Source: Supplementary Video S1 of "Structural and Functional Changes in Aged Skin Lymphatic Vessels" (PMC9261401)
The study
The authors compare the structure and function of skin lymphatic vessels in young (2-3 months) and old (18-22 months) mice, using staining, flow cytometry and live imaging.

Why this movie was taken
It is an example recording of hindlimb collecting lymphatic vessels, most likely in a young C57BL/6J mouse. Indocyanine green (ICG), a near-infrared dye, was injected into the skin of the first web space of the dorsal hindlimb. The mouse moved freely for 30 min, then was re-anaesthetised with isoflurane and imaged. Single greyscale panel; brighter means more ICG signal. Images were taken every 8 s for 30 min per limb, and the first 10 min were left out of the analysis; which part this 114-frame file covers is not stated. No clock or scale bar.

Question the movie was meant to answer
How does the dye signal along the collecting vessels behave over time, and where in the limb is dye seen?

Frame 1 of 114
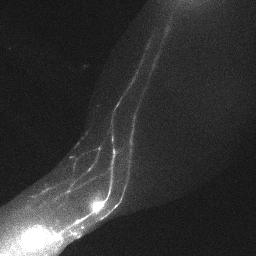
The hindlimb's lymphatics are draining dye-labelled fluid from the foot toward the body, and their transport route is already loaded. In skin generally, injected ICG binds albumin, enters blind-ended initial lymphatics through flap-like gaps between endothelial cells, and passes into collecting vessels. There, lymphatic muscle contracts each valve-bounded segment (lymphangion) in turn, and the valves keep lymph moving proximally. With the animal anaesthetised, skeletal muscle no longer massages the vessels, so this recording mainly tests their intrinsic pumping, which isoflurane may itself dampen.

The saturated patch in the foot is most likely the injection depot, still holding a large reserve of dye. Two main collectors leave this region, bend around the ankle and run nearly parallel up the leg, fading proximally toward a diffuse glow that could be a deeper draining node, though the frame cannot identify it. Both being filled this far fits the 30 min of free movement before imaging. Uneven brightness along them suggests lymph held in separate segments, perhaps at valves. Finer branches beside the ankle also carry dye, probably pre-collectors or collateral routes. The intense spot on one collector near the ankle may be pooled or leaked dye. A single frame cannot show whether the vessels are contracting.

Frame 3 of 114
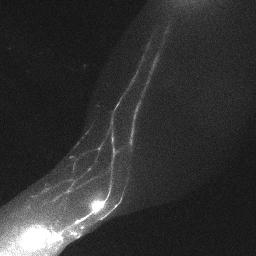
The lymphatic muscle of one collector has probably just pumped, giving the first sign of active transport here. The collector without the intense ankle spot was filled continuously at first; its stretch just above the ankle has now nearly emptied, while the stretch above that has brightened. Most of this shift happened within one sampling step, nominally 8 s, so the contraction wave itself is unresolved. The sharp boundary between empty and full stretches fits a closed valve holding the ejected lymph, though no valve is visible. Inflow of dye-poor lymph could also dim the lower stretch.

The neighbouring collector is emptying at the same time: above its ankle spot its signal has fallen to about half over the two steps, although it remains a continuous column. The two vessels may therefore be pumping together at this moment. Its bright spots keep their positions, as expected of valve sites or junctions. A faint cross-branch now links the collectors near the boundary, and a side branch from the ankle network can be followed into the neighbouring collector, supporting the idea of collateral routes. Flow direction in these branches is unclear.

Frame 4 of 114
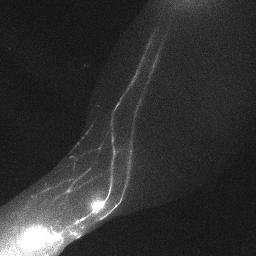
The collector that had emptied above the ankle has refilled within one sampling step, as expected when lymphatic muscle relaxes and the segment draws in lymph from below. Its once-dark stretch is again continuous with the dye-rich ankle segment, while the stretch above, loaded a step earlier, has dimmed, probably because it has now ejected its lymph proximally. This fill-empty alternation strengthens the case for phasic pumping over a slug of dye-poor lymph. However, backflow through a leaky valve would also brighten the lower stretch and dim the upper one, and 8 s sampling cannot show direction. A small bright spot persists at the former boundary, where the cross-branch joins, consistent with a valve or junction.

The neighbouring collector, which had dimmed by about half above its ankle spot, also recovers in this step and brightens toward its proximal end, so its lower column is refilling while lymph may be advancing further up. For this one stroke the two vessels look in phase. Several side branches lose signal, including the link into this collector, and one now ends abruptly, suggesting that the collaterals also fill and empty intermittently.

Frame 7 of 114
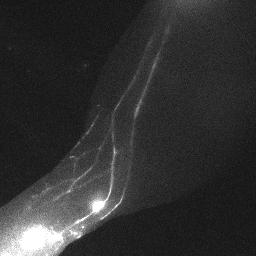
The collector without the ankle spot is now pushing a packet of lymph proximally, and this time the sequence suggests its direction. Its stretch above the ankle dims first, while the stretch above the cross-branch loads. That stretch then dims in turn as the vessel brightens at and beyond the upper bend. This stepwise handover over nominally 24 s fits lymphangions contracting in order with valves limiting return, and for this cycle favours forward pumping over backflow. The contraction itself remains unresolved.

The neighbouring collector fades from its proximal stretch down to the spot above its junction, sample by sample, but stays full below, so the junction is probably a valve or branch point holding back the lower column. The order could mean that the downstream segments ejected first.

The side branch that ended abruptly has refilled and again reaches this collector. Dye advanced along it toward the junction, supporting its role as a tributary, though the collector did not brighten there.

The outer branch along the limb margin behaves differently. Dye creeps up it a little in every sample, extending proximally without any emptying, which suggests passive filling of a vessel that is not pumping.

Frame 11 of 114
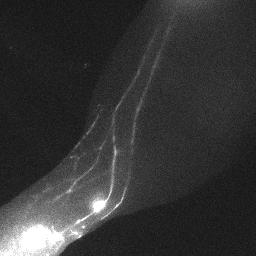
The collector without the ankle spot has completed another fill-and-empty cycle, so its lymphatic muscle is probably pumping repeatedly. The stretch above the ankle refills within one step while the stretch beyond the cross-branch dims. The lower stretch stays largely loaded for three samples, and finally empties as the upper one fills again. Between these states it dims slightly as the upper stretch fills once more and then fades, so at least one weaker stroke probably intervenes. The emptied states lie nominally 32 s apart, but this is therefore not a contraction rate. The cross-branch junction again marks the boundary, making a valve there more likely.

The neighbouring collector does not share this rhythm. Its lower column dims to about half partway through and recovers, and dye returns to its faded proximal stretch. Its junction spot is therefore not a lasting block, and lymph probably passes it intermittently. The cross-branch carries visible dye most clearly in that dim phase, consistent with a shunt opening or filling as pressures shift; its flow direction remains unknown.

The outer branch keeps gaining dye steadily along its length, with none of this fluctuation.

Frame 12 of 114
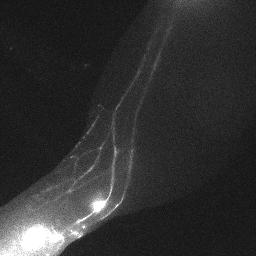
The collector without the ankle spot has entered its filling phase again. Its lymphatic muscle has probably relaxed above the ankle, letting the segment draw lymph from the dye-rich ankle stretch. The nearly empty gap is once more a continuous column up to the cross-branch junction, while the vessel beyond dims. This is the same one-step exchange seen in earlier cycles, so it looks like a repeating pump stroke, with lymph above the junction probably ejected proximally. Some backflow through that junction would look similar and cannot be excluded at this sampling.

The neighbouring collector changes little and stays filled on both sides of its junction spot, again out of step with its partner.

Among the side branches, the tributary dims in its ankle portion but can be followed more clearly to the neighbouring collector, and a fine arched connection to the outer branch now carries visible dye. Lymph is probably being redistributed through this network, with at least some moving toward the collector.

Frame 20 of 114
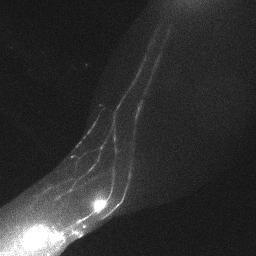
The collector without the ankle spot keeps pumping, and its beats now come at the limit of what the recording can resolve. Its stretch above the ankle empties, refills and empties in alternate samples: three emptied states lie nominally 16 s apart, half the earlier spacing. Either its lymphatic muscle beats irregularly or earlier strokes fell between samples. By now the lower stretch is loaded again, the vessel around the cross-branch is dim and lymph has collected at the upper bend, as if one packet has moved on while the next fills behind it.

The neighbouring collector is emptying too: its lower column and junction spot fade while a second bright spot sits just proximal to them. This exchange also occurred earlier in the interval, suggesting that lymph passes the junction into the next segment, probably through a valve.

The cross-branch again carries dye only briefly, around the partner's first emptying. The tributary now reaches the neighbouring collector clearly while its ankle end dims, consistent with drainage into that vessel.

The outer branch goes on filling smoothly, so its dye probably arrives by slow passive flow rather than strokes.

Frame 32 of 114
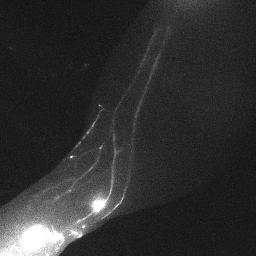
The collector without the ankle spot goes on pumping, probably by contraction of its lymphatic muscle. Above the ankle it nearly empties three times with refilling in between, the last time now, while dye extends beyond the upper bend. These emptied states are nominally 24 and 48 s apart, with only shallow dips in the longer gap. That could mean uneven beating, but strokes may also have fallen between samples.

The neighbouring collector's lower column and junction spot recover, dim and are now filled again, while its stretch beyond the upper bend has faded. This could mean that the downstream segments have ejected while the lower ones fill. The cross-branch shows as a stub at this junction several times, both when the partner is emptied and when it is filled, so the stub does not simply follow the partner.

The tributary's link to this collector fades, returns and is lost again, leaving dye ending at a bright bulb. Lymph is probably held there behind a valve and released intermittently.

The outer branch has filled to about five times its starting signal over nominally 4 min, without any beat. It probably lacks pumping muscle, or is not contracting. A bright spot at its lower end is now intensifying. The foot depot remains saturated, so dye supply is unlikely to be limiting.

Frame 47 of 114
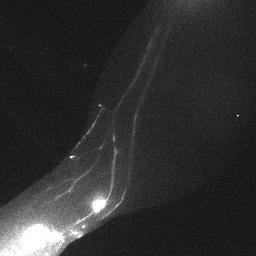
The neighbouring collector, which carries the ankle spot, now gives its clearest sign of moving lymph in packets. Its lower column nearly empties while the stretch between the foot depot and the ankle spot is loaded, and has refilled by the next sample, as expected if lymphatic muscle empties a segment that then draws on fresh lymph from below. Now the column is full to the junction spot and the second spot just above it, the next stretch to the upper bend is dim, and the vessel beyond is loaded. That gap, formed within about 16 s, probably marks a lymphangion that has just ejected proximally, with a valve near the second spot.

Its partner has filled and emptied repeatedly, often in alternate samples, and is now nearly empty down to the ankle, showing no fixed timing relative to this vessel.

The tributary's link beyond its bulb comes and goes: it is usually visible while the bulb is dim and shortens when the bulb is bright, supporting repeated release of held lymph toward the collector.

The outer branch has passed its peak and is slowly losing dye, while the spots at its two ends keep brightening. Persistent supply and changing segment filling again point to pumping, not depot exhaustion, as the cause of the collector fluctuations.

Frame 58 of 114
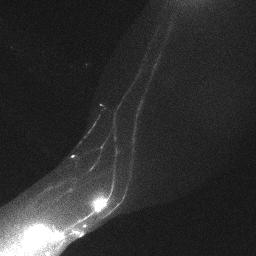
The neighbouring collector, which carries the ankle spot, runs through several transport cycles. Its gap below the upper bend refills within one sample, nominally 8 s, as the lower column dims, which suggests that lymph held at the second spot has passed into the next lymphangion. The lower column then reloads and nearly empties three more times, at spacings of nominally 16 to 32 s. It is now an even, dimmer column running through the junction, with its proximal stretch faded, as if the downstream segments have ejected.

Its partner nearly empties above the ankle while this column is fullest, then regains a faint but continuous column from the ankle toward the proximal glow. The cross-branch stub is brightest when the neighbouring collector dims, and not clearly when the partner is emptiest, so it may take or return lymph displaced from the neighbouring vessel.

The tributary shows the clearest handover: its ankle portion has dimmed and a dark gap has opened, while the loaded stretch beyond reaches the collector. This fits a segment ejecting forward, with a valve probably limiting return.

The outer branch continues to drain without pulses, though the spots at its ends stay bright.

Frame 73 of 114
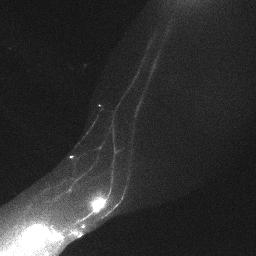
The neighbouring collector, which carries the ankle spot, now shows the direction of its transport. Its lower column cycles several times, then lymph fills from the ankle only partway up, leaving a faint stretch below the junction. One sample later that loaded stretch has dimmed and the vessel above the junction, including the second spot, has brightened; by the next sample a new column reaches the junction. It then fades again. This ordered advance favours forward pumping by successive lymphangions, though single contractions remain unresolved.

Its partner empties above the ankle while lymph stays loaded beyond the upper bend, then refills, empties once more and is now partly depleted below that bend, still without fixed timing relative to its neighbour.

The tributary hands lymph forward twice. Its dark gap first closes; then its ankle portion is loaded while its middle is nearly empty, and in the next sample the ankle portion has dimmed and the middle has filled. The gap reopens near the ankle and closes again as the ankle portion reloads, as expected of a segment refilling after ejection. The cross-branch stub again appears when the neighbouring collector dims, perhaps through pressure changes or lymph diverted into the stub.

The outer branch has fallen to about half its peak, draining smoothly.

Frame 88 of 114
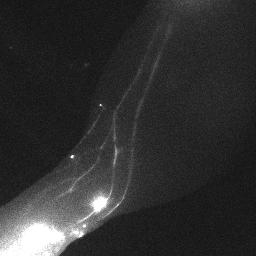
The collector with the ankle spot runs through another ordered transport cycle, consistent with its lymphatic muscle emptying successive lymphangions. Its lower column loads from the depot side up to the junction, then dims below it while the stretch toward the upper bend fills. Nominally 16 s later that upper stretch has dimmed and the lower column has reloaded to the second spot. Lymph is now concentrated just below and at the junction, with a dimmer column nearer the ankle, probably a packet advancing toward the next segment.

Its partner again nearly empties above the ankle, recovers, dims and refills, so it is still pumping. The cross-branch stub also appears while the neighbouring column is loaded, so its link to that vessel's dimming is looser than I suggested.

The tributary empties near the ankle as dye shifts toward its bulb, then reloads twice. The arched connection shows dye during both depletions, perhaps because lower tributary pressure lets the outer branch drain into the bulb, though its flow direction is unresolved.

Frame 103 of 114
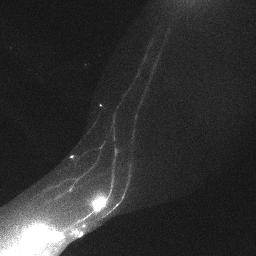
The collector without the ankle spot is refilling from the ankle side. It has nearly emptied above the ankle about five times in this interval, most recently nominally 16 s ago. By the next sample a dim column had returned, and now its ankle end is brightest and fades upward, leaving a faint gap below the cross-branch. This gradient favours forward filling over backflow here, probably as lymphatic muscle relaxes, though a further stroke between samples could have shaped it.

The neighbouring collector hands lymph between adjacent segments: its depot-side stretch dims while the column above the ankle spot is full, then reloads as that column dims, before the column recovers. The cross-branch stub is clear in both dim phases, but also in between.

The tributary shifts lymph from its ankle end into its middle, reloads, and is now fed by two visible ankle roots. Its link to the neighbouring collector comes and goes and is now cut short beyond the bulb. The arched connection carries dye even with the tributary loaded, so my suggestion that tributary depletion lets it drain is weakened.

The outer branch is now close to its starting faintness, while the spots at its ends remain bright, so dye there is retained after the branch itself has cleared.

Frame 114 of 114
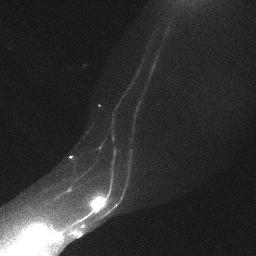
The limb's collecting lymphatics are still cycling as the recording ends, most likely through their own lymphatic muscle. The collector with the ankle spot repeats its handover twice: its column above the spot fills while the depot-side stretch dims, then fades as that stretch reloads, each exchange taking about 16 s or less. After the first, dye strengthens beyond the upper bend, supporting onward transport. Its partner empties above the ankle twice. After the second emptying its column regrows from the ankle upward, reaching only partway in one sample and the cross-branch in the next, nominally 16 s in all; the stretch beyond the cross-branch then brightens. This ordered sequence again favours forward transport.

The tributary dims near the ankle three times, at spacings of nominally 24 to 32 s, and its link to the collector is visible each time, strengthening the case for pulsed drainage into that vessel. A fine branch from the outer spot also shows in some of these depletions, possibly because emptying draws in lymph.

The foot depot remains saturated and its bright patch has enlarged, and the collectors keep their routes, so varying segment filling, rather than loss of supply, best explains their fluctuating signal. The outer branch has nearly cleared, leaving only its two bright spots. Sampling is too coarse to give contraction rates.

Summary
Collecting lymphatics carried ICG-labelled lymph from the foot depot up the leg, most likely through phasic contraction of lymphatic muscle between one-way valves. Both main collectors were loaded from the start, consistent with the earlier free movement. Both dimmed above the ankle by about 16 s, refilled within one 8 s step, and then kept filling and emptying to the end, nominally 15 min, with no consistent phase between them. Each lower column changed by more than a quarter of its mean in most 8 s steps, so many strokes were probably missed. Lymph moved on in ordered steps: in the collector without the ankle spot a packet passed proximally by about 48 s and an ankle-first refill took about 16 s near the end; in its neighbour a partial column advanced past the junction within one step at about 9 min. An ankle tributary pulsed toward the neighbouring collector. By contrast, the outer branch filled smoothly toward its proximal end, rising about fivefold over 4 min, then drained almost completely without pulses, leaving bright spots at its two ends. Collector loading fell in the first minutes and later partly recovered, while the depot stayed saturated, so changing segment volume explains the rapid fluctuations better than loss of supply. Valves and wall contractions were inferred, not seen.

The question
The movie answers partly. It clearly shows where dye lies: the foot depot, two collectors running past the ankle and up the leg, an intense ankle spot, a branched ankle network, an outer branch and a diffuse proximal glow (frames 1 and 114). In mice two popliteal collectors are known to flank the saphenous vein (PMC12714131), so these may be that pair and the glow the popliteal node, but this is a guess. It also clearly shows two behaviours: collector and tributary signal fluctuates segment by segment, while the outer branch rises and falls once. Frames 3, 4 and 7 show emptying, refilling and handover; frames 68–70 and 109–113 support forward filling. It does not give true contraction rate, flow direction in every branch, pumping pressure or the identity of the proximal glow. Mouse leg collectors under isoflurane have been reported near three contractions per minute in treated arthritic mice, and isoflurane is known to slow them (PMC9325893); at about 20 s per beat, 8 s sampling barely resolves strokes. One limb cannot show an effect of age.

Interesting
1. The outer branch filled and drained without beats, and its two end spots brightened over about the first 6–8 min and stayed bright after the branch cleared. It may be a non-contractile pre-collector; on the mouse foot, pre-collectors without spontaneous contractions have been described beside contracting collectors (PMC12714131). The spots may be pooling at a valve, a dive in depth, or local leak or uptake. I am confident of the time course, unsure of the cause. High-magnification ICG imaging followed by staining for smooth-muscle actin, LYVE1, podoplanin and valve markers could distinguish these.

2. The parallel collectors kept no consistent phase despite draining the same foot region. Each may have its own pacemaking and load. I am moderately confident, because 8 s sampling can alias rhythms. Faster imaging of both, with calcium reporters in lymphatic muscle and wall-diameter tracking, would test this.

3. The tributary's link to the collector tended to appear as its ankle portion dimmed. The cross-branch stub tended to be brightest one sample before the neighbouring column was fullest, and did not follow the other collector. These branches may act as pulsed inlets or pressure-relief shunts. Confidence is moderate for the tributary, low for the stub's function. Photobleaching or tracer-particle tracking would show flow direction, and briefly occluding one collector would test shunting.

